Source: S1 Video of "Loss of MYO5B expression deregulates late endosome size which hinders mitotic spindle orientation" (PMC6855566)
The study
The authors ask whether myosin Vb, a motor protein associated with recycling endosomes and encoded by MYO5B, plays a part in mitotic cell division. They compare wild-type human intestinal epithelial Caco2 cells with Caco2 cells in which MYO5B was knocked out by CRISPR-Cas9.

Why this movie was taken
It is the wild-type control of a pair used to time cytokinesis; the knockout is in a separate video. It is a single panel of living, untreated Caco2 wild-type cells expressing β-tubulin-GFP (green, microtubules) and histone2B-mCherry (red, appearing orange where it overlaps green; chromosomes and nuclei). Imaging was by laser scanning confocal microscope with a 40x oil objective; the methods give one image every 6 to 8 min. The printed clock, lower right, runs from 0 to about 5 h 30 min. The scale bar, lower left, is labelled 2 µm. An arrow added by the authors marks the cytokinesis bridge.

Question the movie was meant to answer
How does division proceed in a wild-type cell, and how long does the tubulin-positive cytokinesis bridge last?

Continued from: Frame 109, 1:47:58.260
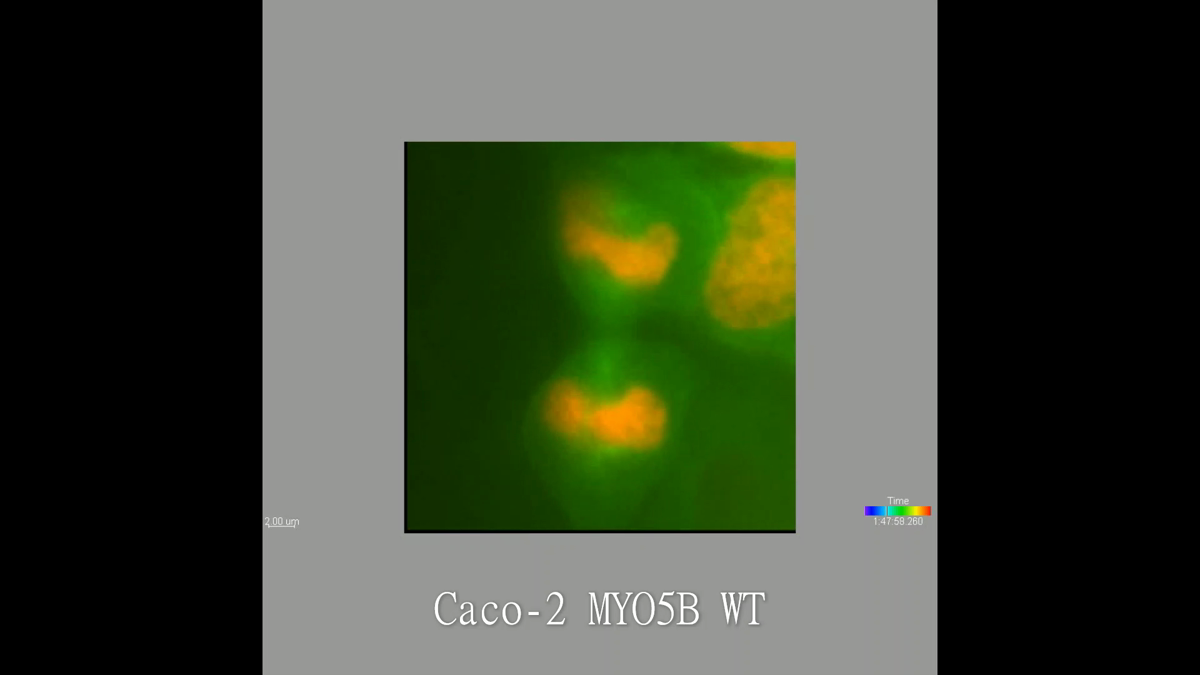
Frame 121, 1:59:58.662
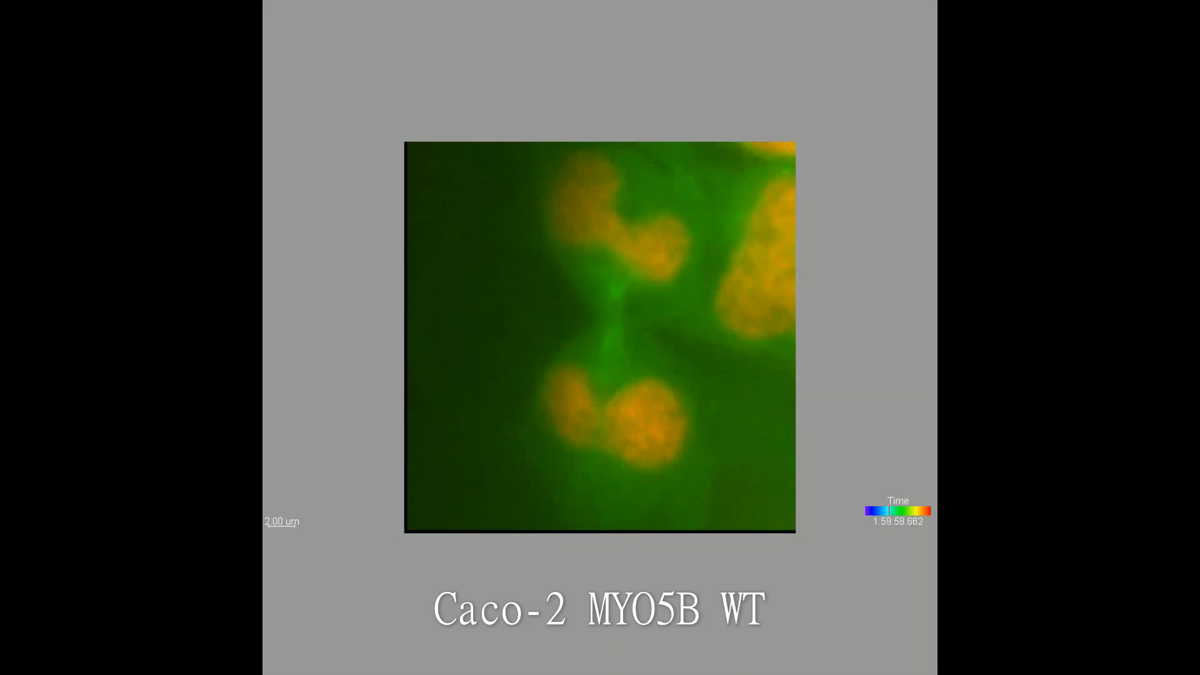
The Caco2 cell has furrowed almost completely, and its midzone microtubules are being packed into an early cytokinesis bridge. The diffuse β-tubulin-GFP between the daughters became a continuous strand by about 1:54, then narrowed by 2:00 to roughly 1.5 µm at the waist, with a brighter stretch on each side. This fits the actomyosin ring compressing antiparallel bundles. The dimmer centre could be the protein-dense midbody, which often looks tubulin-poor in other cells, but it may lie slightly out of focus. Bridge timing can reasonably start at about 1:54–2:00; the strand still joins the daughters, so abscission is not shown.

Both daughter nuclei have swollen, and their histone2B-mCherry is dimmer and mottled, as expected from decondensation and probably renewed nuclear import. Both remain lobed: one is folded around its pole side, while the other has a cleft where bridge tubulin ends. That fits microtubules shaping the nuclei as they re-form, although cause is unproven. No chromatin is visible in the bridge, which argues against trapped DNA delaying its cutting.

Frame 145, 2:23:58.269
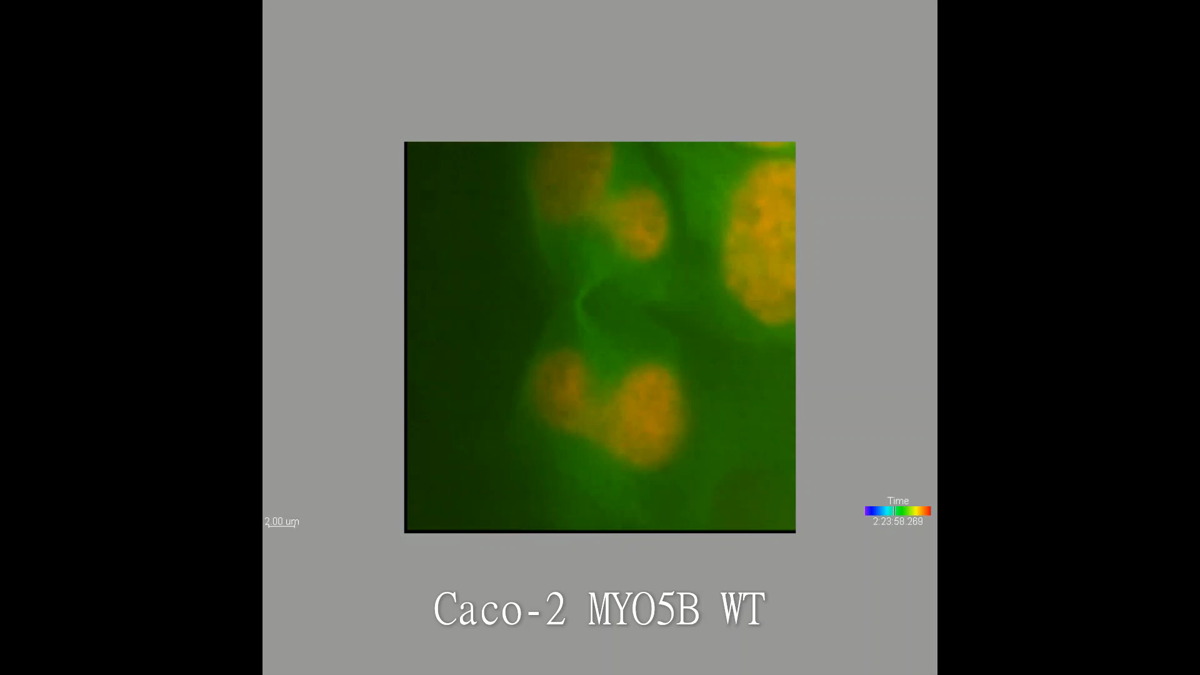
The daughter Caco2 cells have matured their intercellular bridge and remain connected. Between about 2:06 and 2:18 the broad β-tubulin-GFP strand narrowed from about 1.5 µm to a crisp line, now roughly 0.6 µm wide, as expected once the ring has closed and midzone bundles are compacted. The bridge's tubulin is now continuous and stands out most near its middle, so the earlier dim centre did not last. It may have been out of focus, or it may have been an early tubulin-poor midbody that is no longer resolved in the thin, curved bridge; without a midbody marker these cannot be separated.

The bridge has also bowed away from the neighbouring cell by about 2.5 µm, more than the nuclei shifted, leaving a tubulin-poor cleft on its concave side. The daughters' tubulin has spread on either side of this cleft, so respreading cells may be bending the bridge. One-sided furrow ingression, common in epithelia, could also contribute.

Both nuclei remain two-lobed with dimmer, softer histone2B-mCherry, from decondensation or focus. Counting from 1:54–2:00, the bridge has lasted 24–30 minutes, with no sign of abscission.

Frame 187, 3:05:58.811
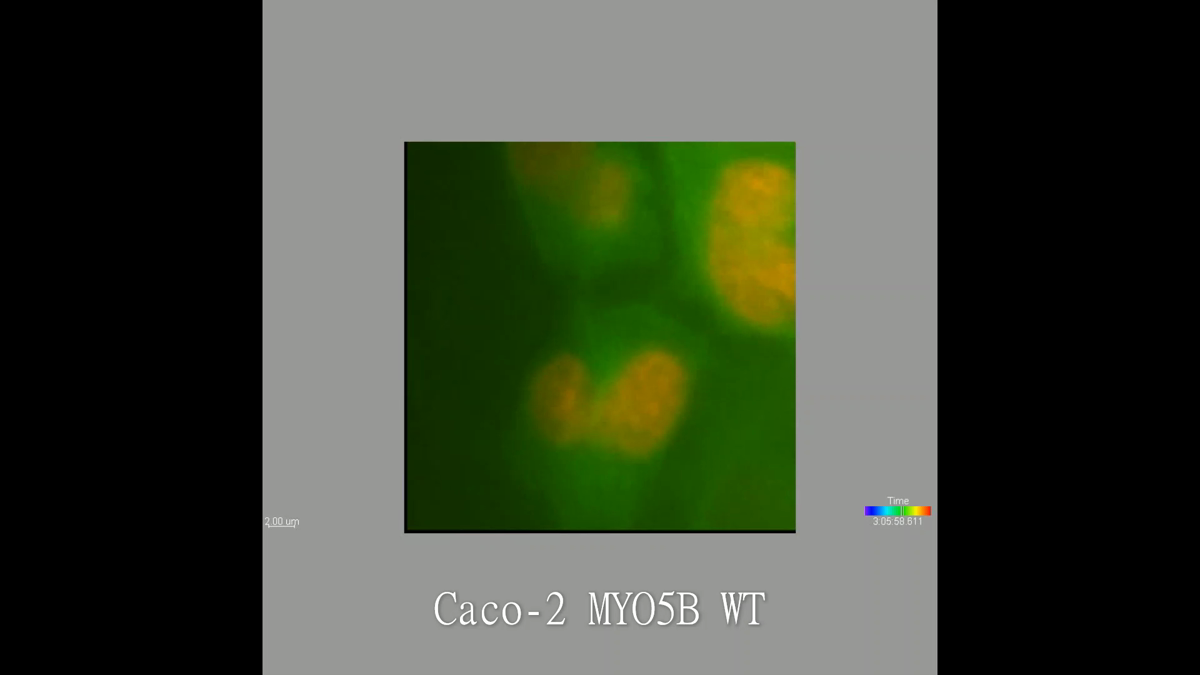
The daughter Caco2 cells have lost their tubulin-positive bridge, probably because bridge microtubules were cleared as the cells approached or completed abscission. The β-tubulin-GFP arc dimmed but stayed continuous until about 2:36. By 2:42 only a tapered stump remained on the lower daughter, and it faded over the next 12–24 minutes. Starting from 1:54–2:00, the bridge lasted roughly 36–48 minutes.

In other cells, spastin cuts bridge microtubules while ESCRT-III constricts the membrane, so losing tubulin does not prove that the membrane was severed. The upper daughter's nucleus has moved about 4 µm away and lost about a third of its brightness, while its sister's barely changed, so it is probably also leaving focus, which could hide a thin remnant. A tubulin-poor gap now separates the daughters, supporting but not proving separation.

The lower nucleus keeps its cleft, with tubulin concentrated there, perhaps around a centrosome. Its persistence shows that visible bridge microtubules are not needed to maintain the lobes, although they may have helped form them.

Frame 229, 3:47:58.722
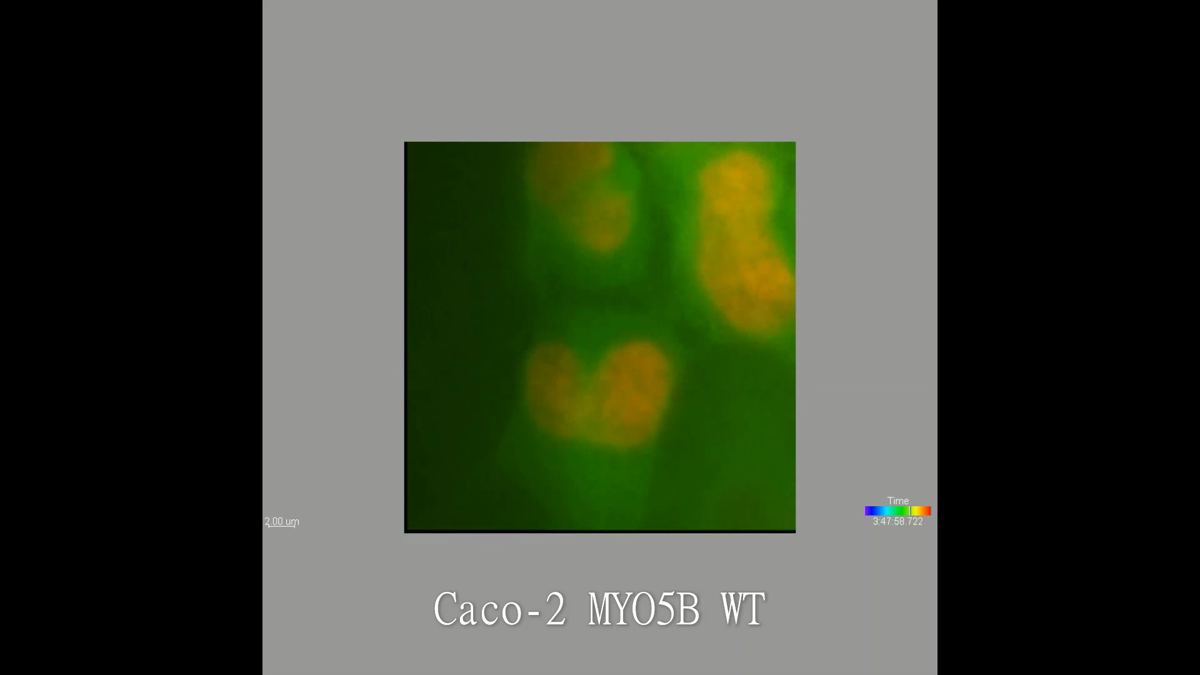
The daughter Caco2 cells are settling into early interphase as separate-looking neighbours, and no tubulin-positive bridge has returned in 42 minutes. The upper daughter's nucleus has come 1–2 µm back towards its sister and, by 3:48, is clearer. A merely defocused bridge is therefore less likely, which supports the earlier 36–48 minute estimate. A narrow tubulin-poor line still lies between the daughters. It is probably their border as they respread against each other, although neither reporter marks membrane, so abscission remains unproven.

Both nuclei are still lobed nearly two hours after telophase began. The upper one shows β-tubulin-GFP in its side notch, while the lower one's lobes look rounder and more broadly joined. Nuclear growth may be slowly filling that cleft, with tubulin, perhaps around a centrosome, still occupying it.

The side neighbour, whose round nucleus was earlier taken for a freshly divided daughter, now has a bean-shaped nucleus with tubulin in its hollow. Its dent appeared long after that nucleus had rounded up, so indentation here need not be left over from envelope re-formation, though rotation could have exposed it.

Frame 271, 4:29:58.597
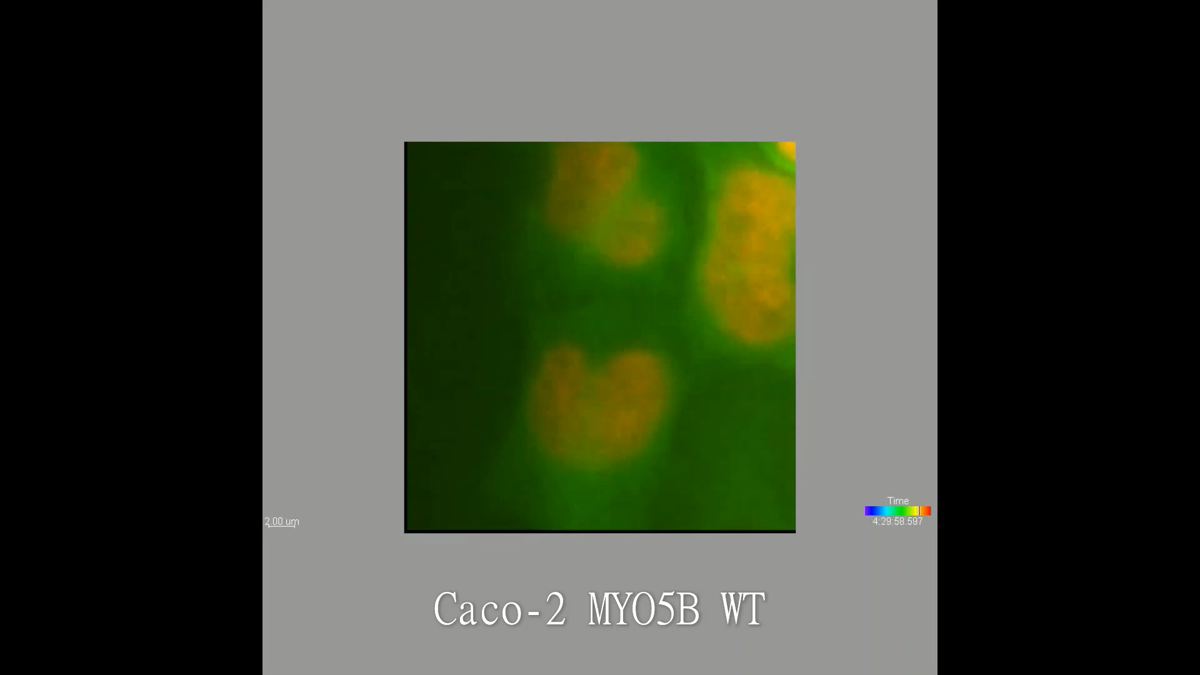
The daughter Caco2 cells continue in early interphase, and the lower nucleus is rounding out as its cleft partly fills. The lobes, joined mainly at their base at 3:48, merged gradually from about 4:00. By 4:30 histone2B-mCherry is stronger between them, although the notch in the outline, a little under 2 µm deep, has hardly become shallower. The nucleus has lengthened from roughly 8 to 9.5 µm along the line to its sister and its outlined area has grown by about a seventh. Nuclear import and envelope growth probably drive this as the tubulin in the cleft becomes less prominent, which supports the earlier guess of slow filling. Rotation or a change of focus could also contribute.

The upper nucleus has not followed: a diagonal, tubulin-rich groove still divides its lobes, so the sisters' nuclei are not recovering in step. It has moved about 1.5–2 µm, slightly closer to its sister.

No tubulin bridge has reappeared almost two hours after its loss, so the 36–48 minute estimate stands. The border between the daughters is now less distinct, perhaps because they have spread closer together or overlap, but membrane separation remains unproven.

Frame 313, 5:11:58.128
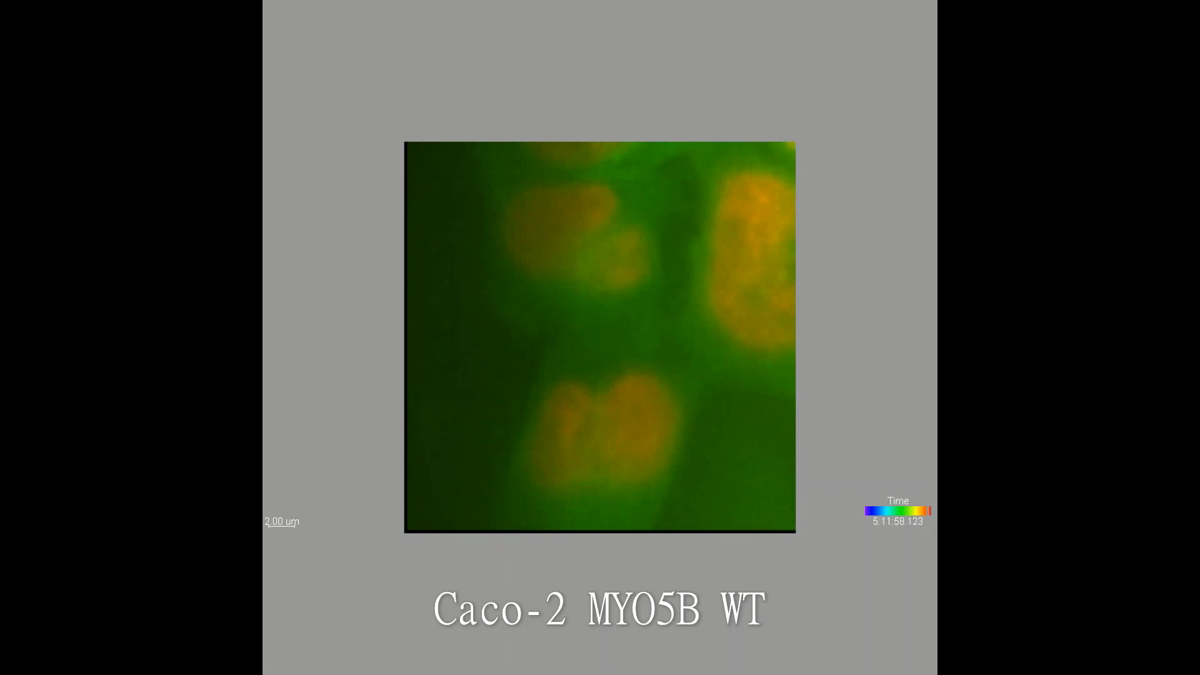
The daughter Caco2 cells remain in early interphase, moving together within the sheet while both nuclei keep their lobed shape. Both nuclei have shifted about 2 µm in the same direction with little change in spacing, while the side neighbour moved much less. This suggests local cell or nuclear movement rather than stage drift alone. A further nucleus has entered behind the upper daughter since about 4:54, perhaps as part of the same rearrangement.

The lower nucleus has not continued rounding: a seam with weaker histone2B-mCherry now runs from its notch along most of its length, clearest from 5:00. The earlier filling was therefore at least partly rotation or focus, and a deep envelope fold probably persists. The upper nucleus's larger lobe has swung and stretched sideways, away from the side neighbour, and β-tubulin-GFP still lies in its groove, so microtubules may be helping to hold or turn it.

No tubulin bridge has returned in 2.5 hours, which is consistent with completed division, although membrane severing is still not shown.

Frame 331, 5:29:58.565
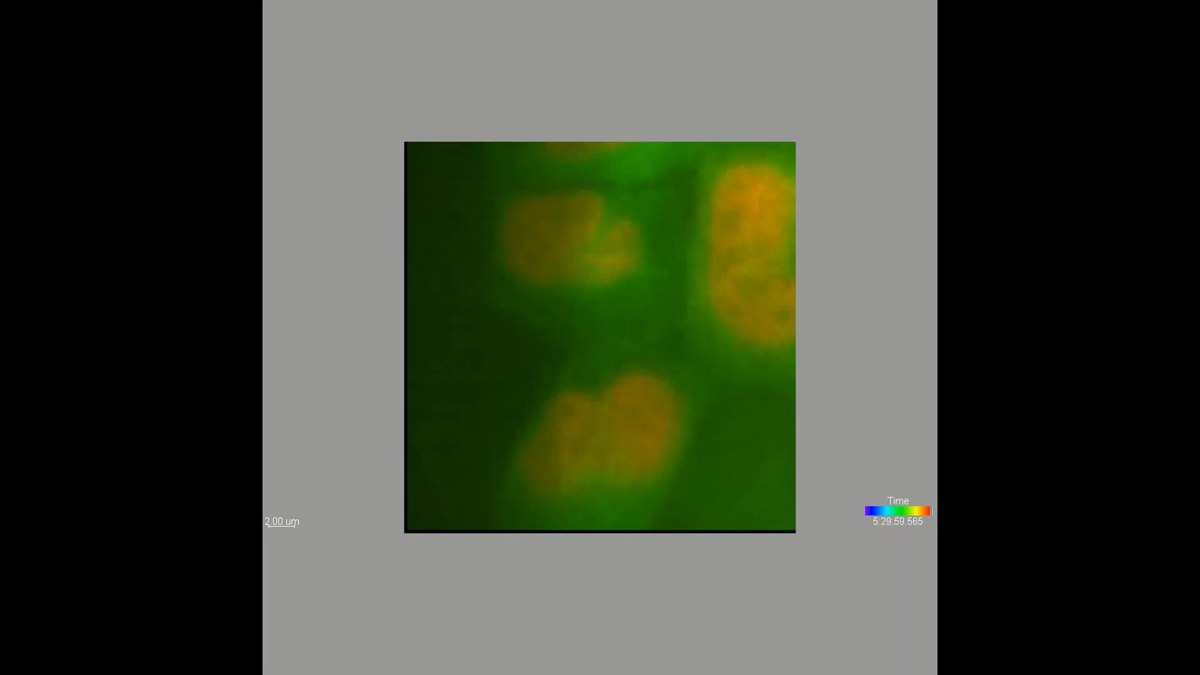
The daughter Caco2 cells end the movie in early interphase, still shifting against their neighbours, with their nuclei lobed but changing shape. A tubulin-poor strip between the upper daughter and the side neighbour has partly filled with β-tubulin-GFP by 5:30, perhaps because the cells spread together or overlap there.

The upper nucleus's larger lobe has kept its sideways position, but its tip beside the notch has drawn back about 1 µm, which opens the groove. The groove is now a sharper, tubulin-containing notch, which supports a persistent envelope fold. The lower nucleus has slanted as its smaller lobe extended away from its sister, and its seam has faded. That seam comes and goes, so rotation or focus probably affects its visibility, and fold depth remains uncertain.

No tubulin bridge has returned in nearly three hours. This wild-type cell therefore went from envelope breakdown to anaphase in roughly 30–40 minutes and kept its bridge for 36–48 minutes. Lasting separation is likely, but without a membrane marker abscission itself is not shown.

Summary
Dividing Caco2 cells rebuild their microtubules, first into a spindle that separates the chromosomes, then into a bridge between the daughters. This cell stayed in interphase, probably G2, until about 0:42. Its chromosomes condensed in a closed nucleus by 0:48, beside a growing tubulin aster. The envelope broke down at 0:54–1:00, leaving the chromosomes in a horseshoe around one visible aster. By 1:12 the spindle was bipolar, and by about 1:24 a plate had formed, suggesting balanced kinetochore attachment. Sister chromatids separated at about 1:30–1:36 without visible lagging chromatin, and a waist formed between the daughters, presumably closed by an actomyosin ring.

The chromatin was decondensing by 1:48. Midzone microtubules were packed into an early bridge at 1:54–2:00, which thinned to about 0.6 µm by 2:24 and lost its continuous tubulin between 2:36 and 2:42. The daughters then stayed in early interphase until 5:30, shifting within the sheet while their nuclei remained lobed.

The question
The movie answers the question partly. It clearly shows an orderly division: prometaphase (1:00), separated sister chromatids with a furrow (1:36), and daughters without a tubulin bridge (3:06, 5:30). Envelope breakdown to anaphase took roughly 30–40 minutes. The tubulin-positive bridge, seen in the 2:00–2:36 frames, lasted about 36–48 minutes. That range reflects 6-minute sampling and the choice of start; counting from the midzone at 1:36 would give about an hour. Changing focus could slightly hide the end. Loss of tubulin does not prove membrane abscission. In the paired knockout video the one cell shown keeps a continuous tubulin bridge for roughly 2 h 20 min, from about 3:20 to 5:36, far longer than here. One cell of each kind cannot give a population average or prove that myosin Vb makes the difference.

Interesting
1. Both daughter nuclei stayed lobed for over three hours, often with tubulin in their clefts, although the mother's nucleus was smooth and oval. The knockout cell's daughters are notched for hours too, so lobing does not depend on myosin Vb. Microtubules may shape the re-forming envelope; in HeLa cells lacking YB-1, misplaced microtubules at telophase go with lobed nuclei and low-dose nocodazole reduces them (PMC4350100). I am confident of the lobes, less so of their depth or cause. Three-dimensional imaging with a lamin marker, and brief nocodazole treatment after anaphase, would test this.

2. Only one aster was visible as the envelope broke down, whereas the knockout cell showed two separate tubulin foci beside its still-closed nucleus. Centrosomes may separate late in this cell, or the spindle may have been seen end-on. My confidence in late separation is low. Faster z-stacks with a centrin marker would decide, and partial kinesin-5 inhibition would test dependence on that motor.

3. The bridge bowed to one side, and its last visible tubulin was a stump on the lower daughter. Bridge microtubules may have been cut first near the upper daughter, while respreading cells bent the bridge. In other cells ESCRT-III gathers on one side of the midbody just before abscission (PMC4284674). Confidence is good for bowing, low for one-sided cutting. Membrane, midbody and ESCRT-III markers, with laser cutting of neighbour contacts, would test both.

